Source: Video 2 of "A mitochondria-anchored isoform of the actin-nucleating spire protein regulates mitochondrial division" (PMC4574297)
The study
The authors examine Spire1C, an isoform carrying a 58 amino acid alternate exon (ExonC), in cultured mammalian cells, and ask where it sits in the cell and whether it has a role in mitochondrial division.

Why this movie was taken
It is a fluorescence protease protection assay of membrane topology. Live human U2OS cells co-express GFP-ExonC (green; ExonC alone, with GFP on its N-terminus) and OMI-mCherry (red; a protein of the mitochondrial intermembrane space, used as a control for whether the mitochondrial outer membrane stays intact). Digitonin (10 µM in the caption, 20 µM in the related figure legend) is used to permeabilise the plasma membrane, and trypsin (4 mM) to digest protein it can reach; on-screen labels mark the treatment. Single merged two-colour panel. The printed clock runs from 00:00 to 01:40 (read as min:s) over 21 frames, about 5 s apart if evenly spaced. The caption gives a scale bar of 10 µm.

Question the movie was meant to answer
Is the N-terminal GFP tag on ExonC accessible to trypsin from the cytoplasm or protected from it, compared with OMI-mCherry?

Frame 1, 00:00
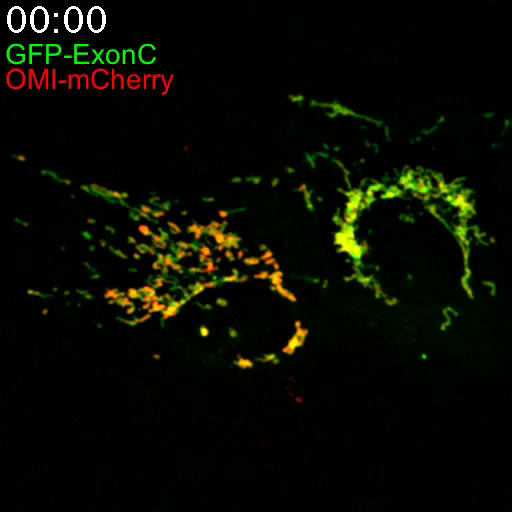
The mitochondria of two neighbouring U2OS cells carry both reporters before any visible treatment, since no digitonin or trypsin label is on screen. GFP-ExonC sits on tubules and short fragments packed around the dark nuclei and thinning toward the periphery, with little signal in cytosol or nucleus, so these 58 residues appear sufficient to bring GFP to mitochondria. OMI-mCherry largely overlaps it, as expected for an intermembrane-space protein, but the balance differs: one cell is richer in OMI-mCherry and has many short, separate mitochondria, while its neighbour is richer in GFP-ExonC and keeps a denser perinuclear network with some long tubules. Unequal expression probably explains the ratio; one frame cannot say why the shapes differ.

Overlap cannot show which side of the outer membrane GFP occupies, because the two faces lie nanometres apart, below optical resolution. The assay uses chemistry instead. Digitonin complexes cholesterol, so at low dose it opens the cholesterol-rich plasma membrane and largely spares the cholesterol-poor outer mitochondrial membrane. Trypsin can then enter the cytosol. A cytosol-facing GFP should be cut away or destroyed, while OMI-mCherry should persist as long as the outer membrane holds. If both disappear, a breached outer membrane would make the result ambiguous.

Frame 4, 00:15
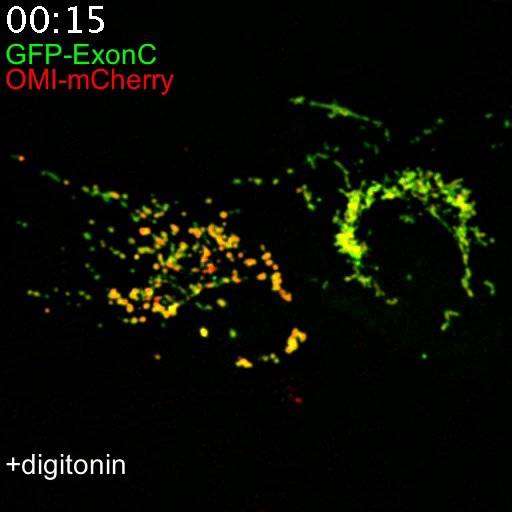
Digitonin has probably opened the plasma membrane of the cell richer in OMI-mCherry, whose mitochondria round up abruptly. They keep their shape when the digitonin label first appears at 00:10, but by 00:15 short tubules have become round bodies and rows of beads. The faint diffuse GFP beside its nucleus also seems to fade, as if soluble protein were leaking out. The neighbour keeps its perinuclear network, with only slight beading, so it is probably permeabilised later or less completely.

A change within about 5 s suggests swelling and pearling, perhaps as calcium and other ions equilibrate across the opened plasma membrane and cytoskeletal support is lost. Drp1-driven division usually takes longer, and thin bridges between beads could go unresolved, so the beads need not be separate mitochondria.

Both reporters stay on the rounded mitochondria. GFP-ExonC is therefore firmly attached, and OMI-mCherry shows no gross outer-membrane leak. Topology remains untested, because no trypsin label has appeared.

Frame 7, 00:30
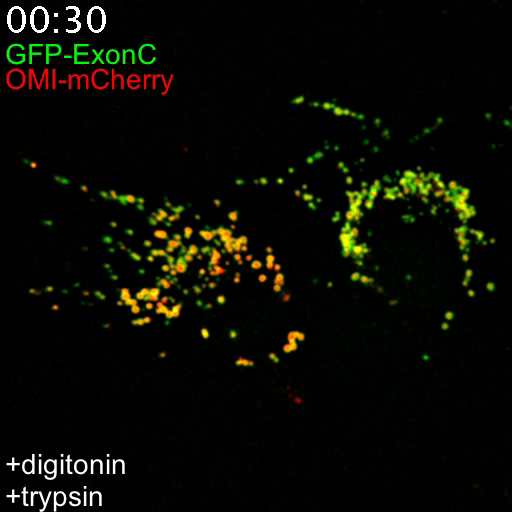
The neighbouring cell now responds as the first did: its perinuclear network and long peripheral tubules become beads and round bodies, mostly between 00:15 and 00:25. The faint GFP haze around its nucleus fades at the start of this change, consistent with soluble protein leaking out. This supports later permeabilisation rather than resistance to digitonin. Because the beading comes before the trypsin label at 00:30, proteolysis is unlikely to cause it.

In the first cell, peripheral mitochondria shift abruptly toward the nucleus around 00:25, while those on the nucleus's far side barely move. That is probably retraction of the cell edge, or a push from fluid as trypsin is added, rather than motor transport.

Swelling makes some mitochondria wide enough to show a GFP-richer rim around an OMI-mCherry-richer centre. This fits GFP-ExonC at the mitochondrial surface, but not yet which face it occupies. Neither reporter is clearly lost at this first trypsin-labelled frame, perhaps because the protease has only just arrived.

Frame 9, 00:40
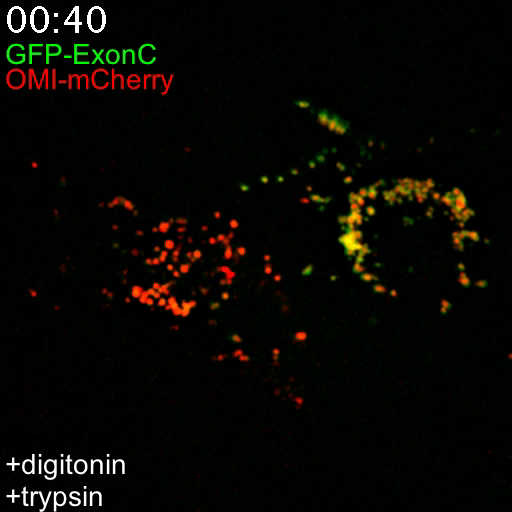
Trypsin has reached the cytosol of the first cell and is removing GFP from the mitochondrial surface. Its outlying mitochondria on the side away from the neighbour are already largely stripped of GFP-ExonC by 00:35, and those near the nucleus follow by 00:40, an order that suggests protease entering from that edge. Wherever the round bodies remain in view they keep OMI-mCherry while their GFP-rich rims vanish, which points to a cytosol-facing N-terminal tag.

The neighbour again lags: much of its perinuclear ring loses GFP relative to OMI-mCherry by 00:40, but the cluster facing the first cell and the processes on that side keep it. This staggering argues against simple photobleaching, which should affect both cells together. Trypsin may destroy GFP or cut its tether so that it diffuses away; fluorescence cannot distinguish these.

The control also dips. In the first cell about a third of the OMI-mCherry signal disappears between 00:30 and 00:40, most strikingly from large groups around the nucleus on the side facing the neighbour. The mitochondria shift at the same time, so lifting out of focus is the likelier cause, but a local leak of the outer membrane cannot be excluded at this point.

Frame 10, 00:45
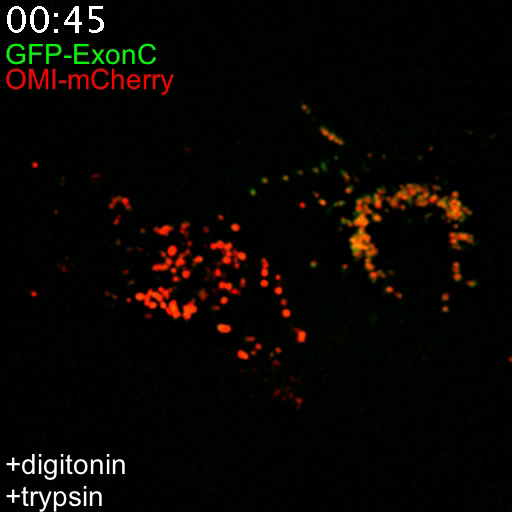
Trypsin is now stripping GFP-ExonC from the part of the neighbouring cell that had lagged. Its perinuclear cluster facing the first cell was the most GFP-rich region at 00:40, but it now shows mainly OMI-mCherry with a thin, patchy GFP fringe. The short row of mitochondria in its outlying process loses its GFP fringe too, while keeping its OMI-mCherry beads. The thin strand reaching toward the first cell dims but stays relatively GFP-rich, perhaps because it began with little OMI-mCherry or because digestion there is incomplete.

In the first cell, OMI-mCherry reappears in many of the places around the nucleus where it had been lost at 00:40, in bright round bodies almost free of GFP. New OMI-mCherry could not accumulate in 5 s, so these mitochondria had probably moved out of focus and come back. That weakens the case for a leak, and most outer membranes still appear to exclude trypsin.

The neighbour's mitochondrial ring begins to narrow, moving in toward its nucleus from both sides. Passive retraction is likely, but its cause is open: trypsin may be loosening adhesions, or permeabilisation may have weakened the cell's support, since the first cell's outlying mitochondria began moving inward before trypsin was labelled.

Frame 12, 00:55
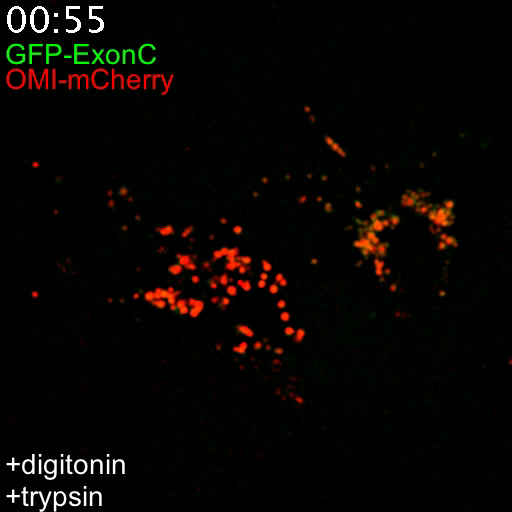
Trypsin removes a little more GFP from the neighbouring cell's mitochondria, while OMI-mCherry remains concentrated inside most of those in view. GFP relative to OMI-mCherry slips from about 0.44 to 0.37, much less than the fall over the previous 15 s, so accessible tag is running out or digestion is slowing. The thin strand settles an earlier question: its GFP-rich beads, including the one at the tip, fade by 00:50 to dim bodies in which weak OMI-mCherry is now apparent. They were therefore both poor in OMI-mCherry and late to be digested.

The same cell appears to be contracting. Its mitochondrial ring draws inward by nearly a fifth of its width and breaks into clumps, and the short row in its process slides toward the nucleus. Loss of adhesion or of cytoskeletal support could each do this; the two reporters cannot tell them apart. Both signals disappear from the gaps, which suggests displacement or defocus rather than selective proteolysis.

In the first cell, round OMI-mCherry bodies stay bright as they shift slightly, so their outer membranes still appear to exclude trypsin.

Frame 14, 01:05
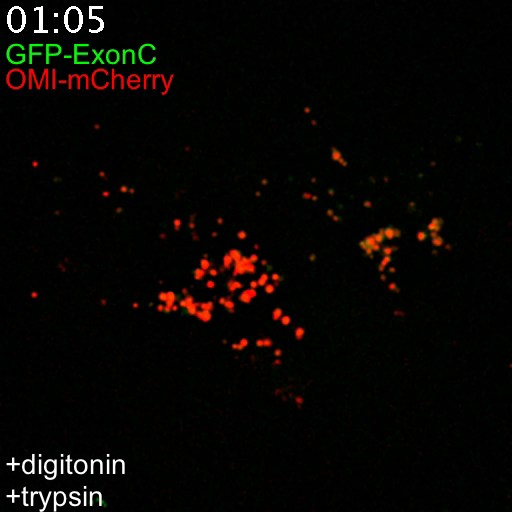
Both cells now mainly contract, and GFP removal has reached a plateau. The neighbour changes fastest. The far arc of its perinuclear ring dims sharply by 01:00 and is nearly gone by 01:05, while the remaining clusters draw inward and the row of beads in its process bunches into a clump. OMI-mCherry and residual GFP vanish together from that arc, and the mitochondria that remain stay bright, so the lost ones have probably left the focal plane as the cell rounds. Local outer-membrane rupture cannot be excluded. Trypsin may drive the rounding by severing adhesions, but the movie does not report adhesion, and inward movement in the first cell began before the trypsin label.

The neighbour's remaining mitochondria still carry faint GFP, no weaker relative to OMI-mCherry than at 00:55. That is about a quarter of the starting ratio, close to the fraction left in the first cell, so this cell looks greener in GFP mainly because it began richer in GFP-ExonC. The remainder could be undigested tag, protected tag or optical spillover; nothing here shows a protected pool.

In the first cell, mitochondria crowd toward the nucleus, yet OMI-mCherry stays bright in round bodies nearly free of GFP. Their retention through this mechanical disruption strengthens the case for intact outer membranes and a cytosol-facing tag.

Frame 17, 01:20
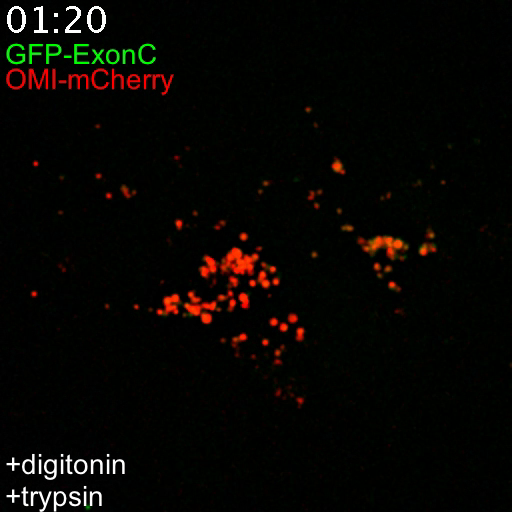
The neighbouring cell keeps contracting, while selective GFP removal has nearly stopped. Its main perinuclear cluster flattens into a compact band, the smaller cluster beside it also tightens, and the clump in its process rounds up and slides toward the cell body. Beads between them move inward too, converging as expected if the cell body is rounding up. The steady movement fits passive collapse better than motor transport, which permeabilisation should starve of ATP.

The faint GFP on those clusters keeps the same ratio to OMI-mCherry over these 15 s, so loss of tag has reached a plateau. Both cells have settled at a similar fraction of their starting ratio, a little under a quarter, which argues against tag being shielded specifically among this cell's packed mitochondria. A small inaccessible pool, slow digestion, or OMI-mCherry light spilling into the GFP signal would each leave such a remainder.

In the first cell, OMI-mCherry stays bright in round bodies nearly free of GFP. One body beside an outlying group brightens over about 10 s, probably by moving into focus. The outer membranes therefore still appear to exclude trypsin about 50 s after its label appeared.

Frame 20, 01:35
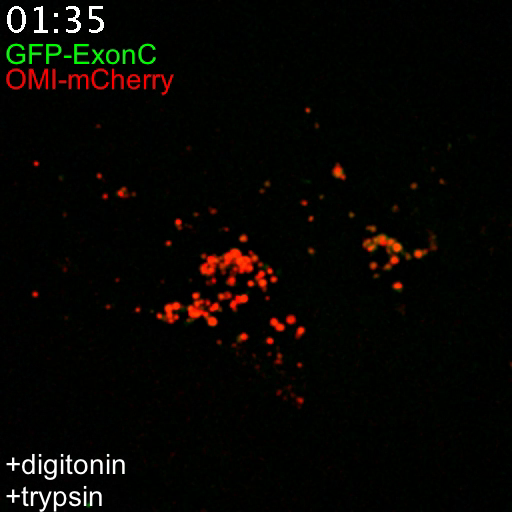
The first cell's outer membranes still appear to protect OMI-mCherry about 65 s after the trypsin label appeared. Its round bodies stay bright and nearly free of GFP, with only small rearrangements, such as two bodies coming to touch. Contact alone does not show fusion, and passive settling is the simpler explanation.

The neighbour's mitochondria are still being displaced. Its flattened perinuclear band loosens into a curved chain of distinct bodies, and the smaller cluster beside it moves inward. The clump in its process creeps toward the cell body. Small beads between them fade and others appear, probably by crossing the focal plane.

The chain keeps its faint GFP at an unchanged ratio to OMI-mCherry although the band has opened, which again gives no sign that packing shields the tag. The GFP now lies over the OMI-mCherry bodies themselves, and the slight GFP fringe at their edges is proportionally no stronger than in the first cell, so it should not be read as a distinct surface pool. Incomplete digestion, a small protected pool or optical spillover remain possible. The main result stands: most N-terminal GFP was accessible from the cytosol.

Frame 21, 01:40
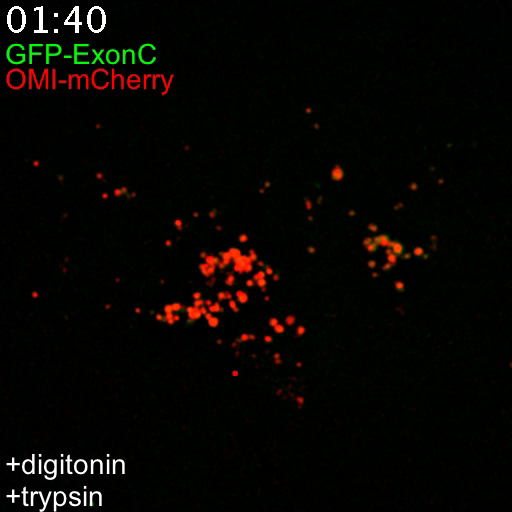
The system ends in a near-steady state: the first cell's mitochondria keep OMI-mCherry about 70 s after the trypsin label appeared, and the neighbour's chain keeps its faint residual GFP-ExonC signal. Only passive settling continues, as the chain shifts slightly and the clump in the neighbour's process becomes a rounder body. The first cell carries the control most securely. In the neighbour, OMI-mCherry in focus has fallen to about a third of its 00:45 level; the bodies still in view remain bright, so mitochondria leaving the focal plane explain this better than a general leak.

Across the movie, digitonin alone left GFP on mitochondria, and its rapid loss came only with trypsin, so most N-terminal tags face the cytosol. The topology of the small remainder is unresolved, and part of it may not be GFP at all but optical spillover. Folded GFP is generally thought to resist trypsin, so cleavage in ExonC or the linker may have released it. The movie never opens the outer membrane deliberately, so it does not itself show that trypsin could remove exposed OMI-mCherry.

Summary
ExonC brings GFP to the mitochondria of two U2OS cells, where it overlaps OMI-mCherry in the intermembrane space (00:00). Digitonin probably opens the plasma membrane of the OMI-mCherry-rich cell first: its tubules round up by 00:15, and its GFP-ExonC-rich neighbour follows, mostly by 00:25. Both reporters stay on the beaded mitochondria, so permeabilisation alone does not release them.

After the trypsin label appears at 00:30, protease reaches the cytosol and removes GFP from the mitochondrial surface. The first cell loses most of its GFP by 00:35–00:40 and the neighbour most of its own by 00:45–00:55, while OMI-mCherry remains in round bodies behind outer membranes that largely still exclude trypsin. OMI-mCherry around the first cell's nucleus drops out of view at 00:35–00:40 but largely returns by 00:45–00:50, as expected from defocus rather than leak. Both cells draw their mitochondria inward. Trypsin may contribute by cutting adhesions, but inward movement in the first cell began at about 00:25, before the trypsin label, so the cause is open. Part of the neighbour's ring loses both signals by 01:05, more likely through defocus than rupture. From 00:55 GFP loss is at a plateau, at a little under or about a quarter of the starting GFP-to-OMI-mCherry ratio in both cells.

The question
The N-terminal GFP on ExonC is mostly accessible to trypsin from the cytosol, whereas OMI-mCherry is protected. The movie answers this clearly for most of the tag. At 00:30, after digitonin, mitochondria still carry both reporters; by 00:40 in the first cell and 00:55 in both, GFP falls selectively, and OMI-mCherry is still present at 01:40. The staggered loss argues against simple photobleaching. In the companion Video 3, where GFP is on ExonC's other end, the same treatment beads the mitochondria but leaves the GFP-to-OMI-mCherry ratio almost unchanged for about 50 s under trypsin. Loss therefore depends on where the tag sits, although that recording does not independently show that trypsin was active.

Two limits remain. The residual GFP signal has unresolved topology, and the outer membrane is never opened to show that trypsin can remove exposed OMI-mCherry. The control is strongest in the first cell; in the neighbour OMI-mCherry in focus falls to about a third of its 00:45 level by 01:40, although the bodies still in view stay bright.

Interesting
1. Mitochondria bead within about 5–10 s, before the trypsin label. This could be swelling and pearling after ion entry rather than division. I am confident of the shape change, not its cause. Calcium chelation, osmotic support and Drp1 loss, with a matrix marker bleached to test continuity between beads, would separate these.

2. GFP stops falling at a similar fraction of the starting ratio in both cells, although they began with different amounts (00:55–01:40). The neighbour's brighter residue therefore needs no special shielding. The remainder could be undigested tag, a constant protected fraction, or OMI-mCherry spilling into the GFP signal; confidence in any one is low. Cells expressing OMI-mCherry alone would measure spillover, and longer digestion, more trypsin and deliberate outer-membrane opening would separate the rest, alongside a known cytosol-facing GFP control.

3. At 00:00, the GFP-ExonC-rich cell has longer, more networked mitochondria than its neighbour. ExonC without Spire1C's actin-nucleating region might compete with endogenous Spire1C and reduce division. This is a guess from two cells with unequal OMI-mCherry, which could itself matter. Measuring mitochondrial length against each reporter's level across many untreated cells, with a different mitochondria-anchored GFP as control, would test it.

